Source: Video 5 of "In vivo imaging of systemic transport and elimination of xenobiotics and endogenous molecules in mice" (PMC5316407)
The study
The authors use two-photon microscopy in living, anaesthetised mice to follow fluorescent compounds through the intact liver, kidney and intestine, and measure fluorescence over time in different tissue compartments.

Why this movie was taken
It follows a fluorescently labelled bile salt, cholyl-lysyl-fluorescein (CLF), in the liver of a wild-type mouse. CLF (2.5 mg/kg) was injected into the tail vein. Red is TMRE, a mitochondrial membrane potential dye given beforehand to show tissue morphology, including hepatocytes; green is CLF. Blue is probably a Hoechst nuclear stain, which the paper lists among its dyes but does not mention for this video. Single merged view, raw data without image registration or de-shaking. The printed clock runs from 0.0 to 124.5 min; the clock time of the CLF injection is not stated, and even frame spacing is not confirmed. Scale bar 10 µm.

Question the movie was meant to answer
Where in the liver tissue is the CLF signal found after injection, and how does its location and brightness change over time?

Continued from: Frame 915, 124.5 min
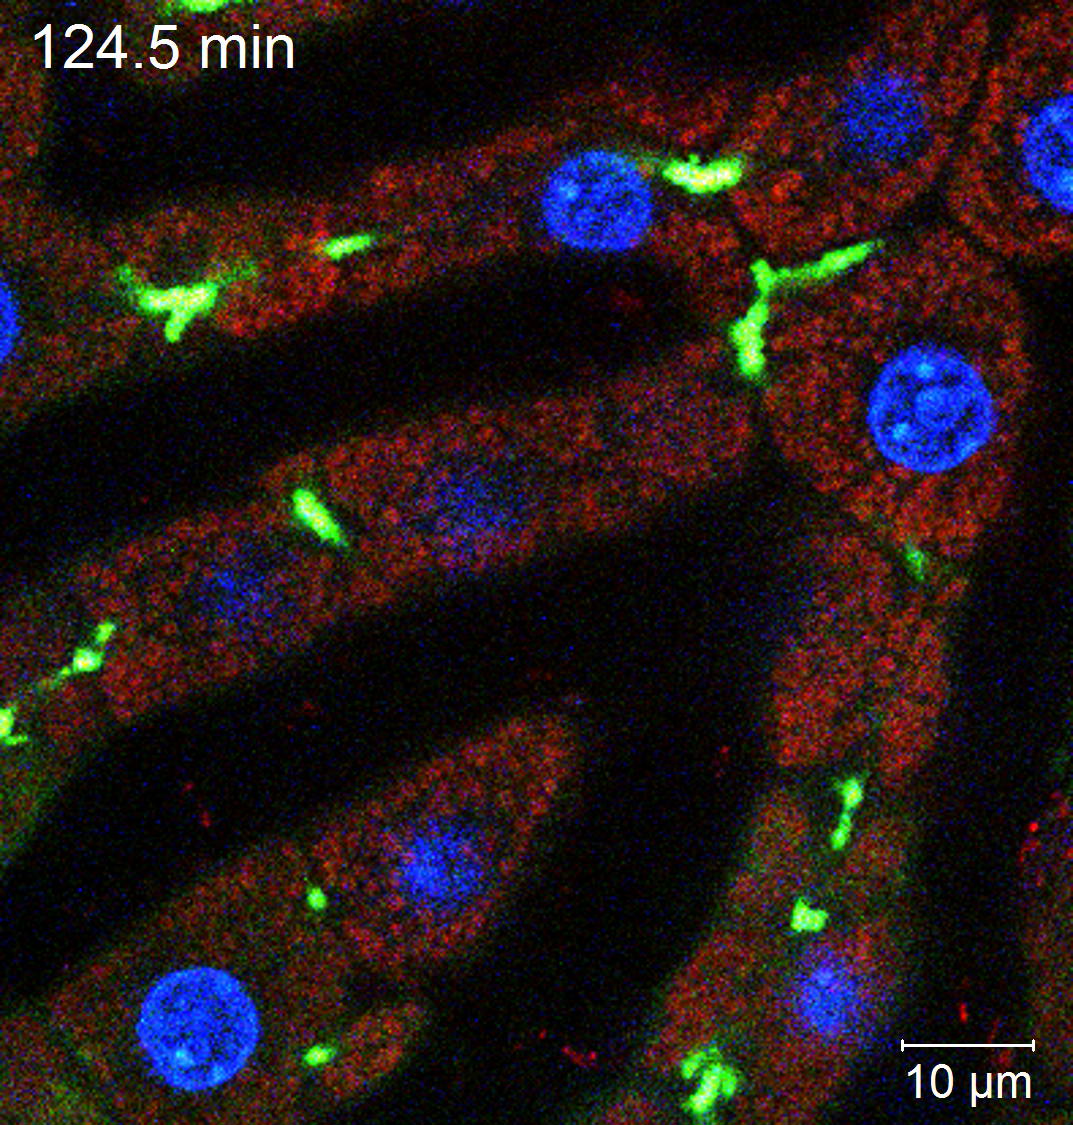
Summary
Hepatocytes carry bile salts from sinusoidal blood to bile canaliculi, and CLF shows each step in turn. CLF fills the plasma at 0.3–0.4 min. By 0.5 min it lines the basolateral surfaces and enters the lateral clefts, stopping short of presumed canaliculi. Cytoplasm loads clearly by 0.8 min, probably through Oatp carriers, equals the sinusoidal signal at about 2.1 min and levels off at about 4 min, while plasma falls to half by 1.9 min and a sixth by 4.2 min. Faint segments at cell contacts from about 5.5 min sharpen into canaliculi by 7.2–8.2 min and keep filling until about 25–30 min. This implies concentrative apical export, probably by Mrp2.

Most cytoplasm dims from about 7 min onward, and the canaliculi hold a steady load to about 50 min while cells go on emptying. The canaliculi then clear slowly: at closely matched depth, bright lumen area is about 40% smaller at 111.5 than at 31.8 min. Saturated cores prevent measuring the amount of dye. Sinusoids show no visible return of dye, suggesting intact tight junctions. Mitochondria stay TMRE-positive, though their contrast halves, which could reflect bleaching, dye loss, depth or some loss of potential.

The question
CLF is found successively in sinusoidal plasma and at basolateral surfaces (0.4–0.5 min), in hepatocyte cytoplasm (0.8–6.4 min) and in canaliculi (from about 7 min, dominant by 11.9 min). Plasma signal rises within seconds and falls within minutes. Cytoplasmic signal peaks at about 4–7 min, and in several cells halves by roughly 40–55 min, later in others. Canalicular signal rises to about 25–30 min, holds, then falls by roughly two fifths by the end. The movie answers location, sequence and the direction of each change: 0.0 min shows no detectable CLF, 6.4 min loaded cells beside nearly empty blood, 31.8 min filled canaliculi and 111.5 min thinner ones at a similar depth. Absolute canalicular amounts remain unknown because of saturation. The transporters are inferred, not tested.

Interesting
First, the pale hepatocyte holds far more CLF than its neighbours and loses almost none until about 25 min, then falls to less than half by 124.5 min. Weak export, strong uptake or more intracellular binding could explain this. Its level barely changes with imaging depth, so I am confident of the delay, not the cause. About two thirds of the frames were taken before it began to fade, so bleaching alone is an unlikely reason for its loss. Z-stacks followed by transporter staining and zonal markers would test it.

Second, canaliculi hold a steady load from about 25 to 50 min while cells go on emptying, so dye must probably be leaving along the network as fast as it enters. Other work in mice reports that small molecules move through canaliculi mainly by diffusion, with measurable flow only in the ducts (PMC7527507), which would suit such slow removal. Local binding remains possible, and lumens clear unevenly. Canalicular photoactivation, with unsaturated detection, would measure movement and resupply.

Third, a basolateral rim about a fifth brighter than plasma appears at 0.5 min and outlasts the plasma's early fall. The authors' dextran movie shows a rim of similar contrast, so red-cell-free space of Disse can explain its brightness without binding. Its persistence to 2.3 min could mean CLF held on microvilli, or simply CLF filling the cytoplasm beneath. I am sure of the rim and unsure of binding. Co-injecting dextran in the same mouse, with and without Oatp inhibition, would separate these.

